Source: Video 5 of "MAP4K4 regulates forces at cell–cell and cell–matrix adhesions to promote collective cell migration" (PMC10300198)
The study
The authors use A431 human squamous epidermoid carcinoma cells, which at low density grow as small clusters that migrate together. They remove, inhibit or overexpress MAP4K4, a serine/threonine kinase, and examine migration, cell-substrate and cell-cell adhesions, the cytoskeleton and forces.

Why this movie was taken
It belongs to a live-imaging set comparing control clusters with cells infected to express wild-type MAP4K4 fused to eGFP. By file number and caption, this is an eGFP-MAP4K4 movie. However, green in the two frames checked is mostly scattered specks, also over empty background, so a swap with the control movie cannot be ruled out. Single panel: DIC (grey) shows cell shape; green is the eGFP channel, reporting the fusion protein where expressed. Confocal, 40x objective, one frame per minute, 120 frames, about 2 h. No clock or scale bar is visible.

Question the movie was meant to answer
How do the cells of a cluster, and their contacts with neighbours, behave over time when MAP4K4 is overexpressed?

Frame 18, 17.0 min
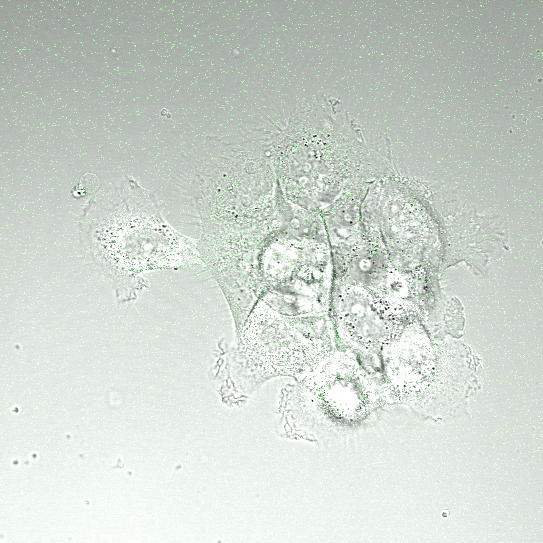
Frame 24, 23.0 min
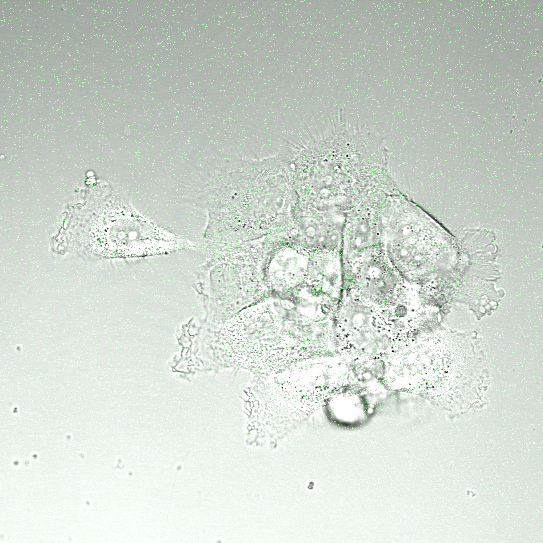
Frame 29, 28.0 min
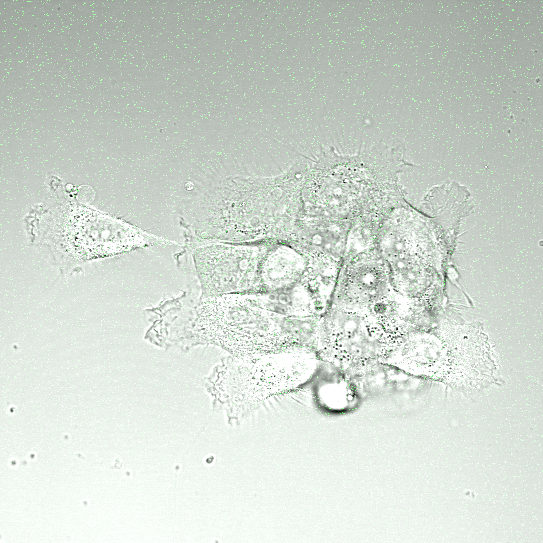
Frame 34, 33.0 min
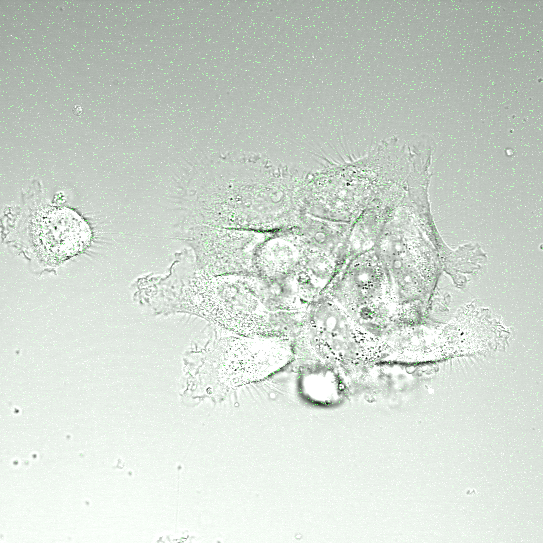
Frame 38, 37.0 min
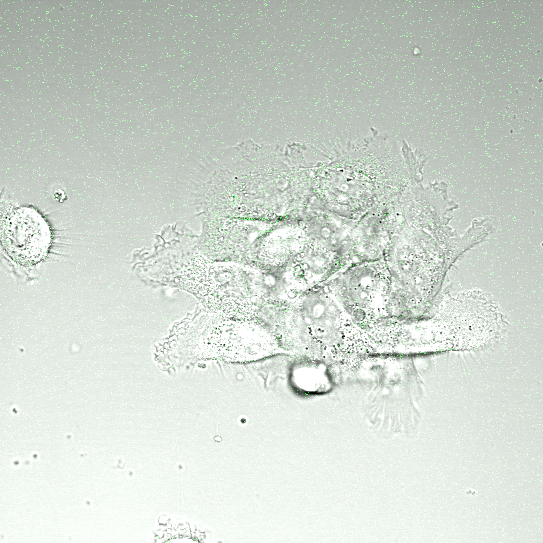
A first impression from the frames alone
The cluster appears to turn in place, clockwise as viewed, by roughly a quarter turn or more. Seen: the long central border is upright at 10–17 min, tilts by 28 min and lies oblique by 33–44 min. A domed cell moves from the upper side (17–34 min) to the lower side (57–85 min) of the flank opposite the outlier, if it is the same cell. The basal cell on the outlier's side climbs that flank from 28 to 66 min. The elongated cell swings from pointing sideways (28–57 min) to downward (93 min), then lies under the cluster (112–119 min). The granule-rich cell crosses the base in the same sense. The region densest in eGFP specks shifts from the upper outlier side at the start to the top by 57 min. Fixed substrate specks stay put, so stage drift or rotation does not explain this. Known: epithelial doublets, confined islands and acini can rotate collectively. Inference: the notes recorded these as separate swings and tilts; one rotation would explain why strong edge activity gives little net displacement. It has no established link to MAP4K4.

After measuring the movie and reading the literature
One free cancer-cell cluster turns, then stops
In one movie, a free-standing cluster of skin-cancer cells turned clockwise by about 60-75 degrees over 80 minutes, inner cells included, and then its core stopped turning clockwise while its edge went on slowly.

What cannot be tested comes first: why the cluster turns, whether MAP4K4 matters, and whether clockwise is preferred. There is one turning cluster, and neither of the two other usable movies repeats it.

A small group of epithelial cells on an open surface can travel, spread, or turn on the spot. This A431 cluster, recorded to show cells detaching when MAP4K4 is raised, did turn for about its first 80 minutes. Marks on the substrate hold still. A flow measurement that recovers known artificial rotations finds clockwise turning in 56 of 59 intervals, at 0.4-1.0 degree per minute to frame 80 and slower afterwards. All nine landmarks move clockwise round the group's centre, and 33 of 36 landmark pairs do. The best single rotation is 62 degrees; shuffled positions fit as well with p = 0.0013. This is less than the quarter turn first claimed, and it begins at frame 1.

The authors' caption says edge cells crawl around the cluster. That does not cover the first 80 minutes, when the core turns 75 degrees and the outer ring 46, a difference of 29 (10-57) that holds for every radius tried. Then the core stops turning clockwise (6 of 20 intervals) while the ring continues slowly (19 of 20).

Several results limit the claim. Rigid rotation is only 12-45% of relative motion before frame 80, and cells shear past one another. Two basal landmarks lag at 10 and 33 degrees. In the first 20 frames the ring leads the core. The elongated cell's late swing comes after core turning ends, so one rotation does not unite all the movements the first reader listed. The idea that turning gives little net travel fits: cells move 150-250 pixels while the landmark centre shifts 17.

The control turns 5 degrees in two hours, with a brief clockwise start; the other MAP4K4 movie drifts weakly the other way while cells enter its field.

Figure 6B shows this cluster at four times but labels only detachment. Figures 1, S1 and S6 do not plot turning, and text and review searches found nothing relevant. The nearest opened paper reports free rotation of T84 carcinoma colonies, with random direction and loss of turning in large or merged clusters. This is a new example of that behaviour.

What is worth following up is the stop, which coincides with lone cells joining at about 70-85 minutes. It is a coincidence in one movie. Measuring turning in the authors' 45 movies per condition would test it and any role of MAP4K4.

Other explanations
1. Stage drift or splice. Against: fixed specks, even frame differences. <0.01.
2. Only edge cells crawl round a still core, as the caption could be read. For: edge cells do crawl; in frames 1-20 the ring leads; after 80 min the ring goes on (19 of 20 intervals) and the core does not (6 of 20). Against: over 0-80 min the core is clockwise in 37 of 40 intervals and turns more than the ring. 0.04 for 0-80 min as a whole; describes the time after 80 min well.
3. Wrong cell identities or focus changes. For: correlation falls to 0.26-0.46 at the worst step for 5 of 9 tracks. Against: the other 4 give 61 deg, and identity-free flow gives 62. 0.04.
4. Pull from the detaching outlier, gone by about 33 min. Against: turning is as fast at frames 31-70 (0.63-0.99 deg/min). 0.1 as main cause.
5. MAP4K4 effect. For: the control has no steady turn. Against: the other MAP4K4 movie does not turn the same way; one cluster each; green is weak here. Untestable with these movies; 0.15.

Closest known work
NEAREST, PMC9943890 (opened passages): T84 colon-carcinoma colonies, freely expanding, rotate spontaneously like a disc; direction random between clusters; rotation suppressed in large, irregular or merged clusters; outer cells suggested to drag inner ones. Same: unconfined carcinoma cluster turning in one sense. Differs: cell line; there rotation was persistent, tracking 12 h; their size limit is about 60 µm diameter, this cluster is about 100 µm by my rough reading of the Fig 6B bar; here the core turns more than the ring over 0-80 min. Left as new: one A431 case, its core-ring difference and its stop.
PMC5382290 (opened passages): running and rotating modes of fly border-cell clusters, with neighbour exchange. Same idea of little net travel with active cells; different system.
PMC3291507 (opened passages): Misshapen, the fly relative of MAP4K4, needed for follicle planar polarity and egg elongation; rotation only as background.
PMC6718686 (not opened, abstract opening only): Misshapen restricts border-cell protrusions; no rotation in what I saw.
PMC12714399 (not opened, abstract opening only): rotational versus invasive epithelial migration and P-cadherin.

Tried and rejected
Integer-pixel flow gave the same sign and was replaced by calibrated subpixel flow. First V4/V6 run failed on greyscale format, redone with scaled mask. Angle table failed in a check, redone in a check. The permutation test missing from the first version was run in a check. Core-ring lag correlation is weak (0.28 at zero lag, 0.38 with core 8 min later), one cluster, so I do not claim the edge leads. After 80 min landmarks give -10 deg and core -13 (-30 to -4); too small, with shaky tracks, to claim a reversal. V6's weak opposite turning is not claimed as rotation because cells enter the field.

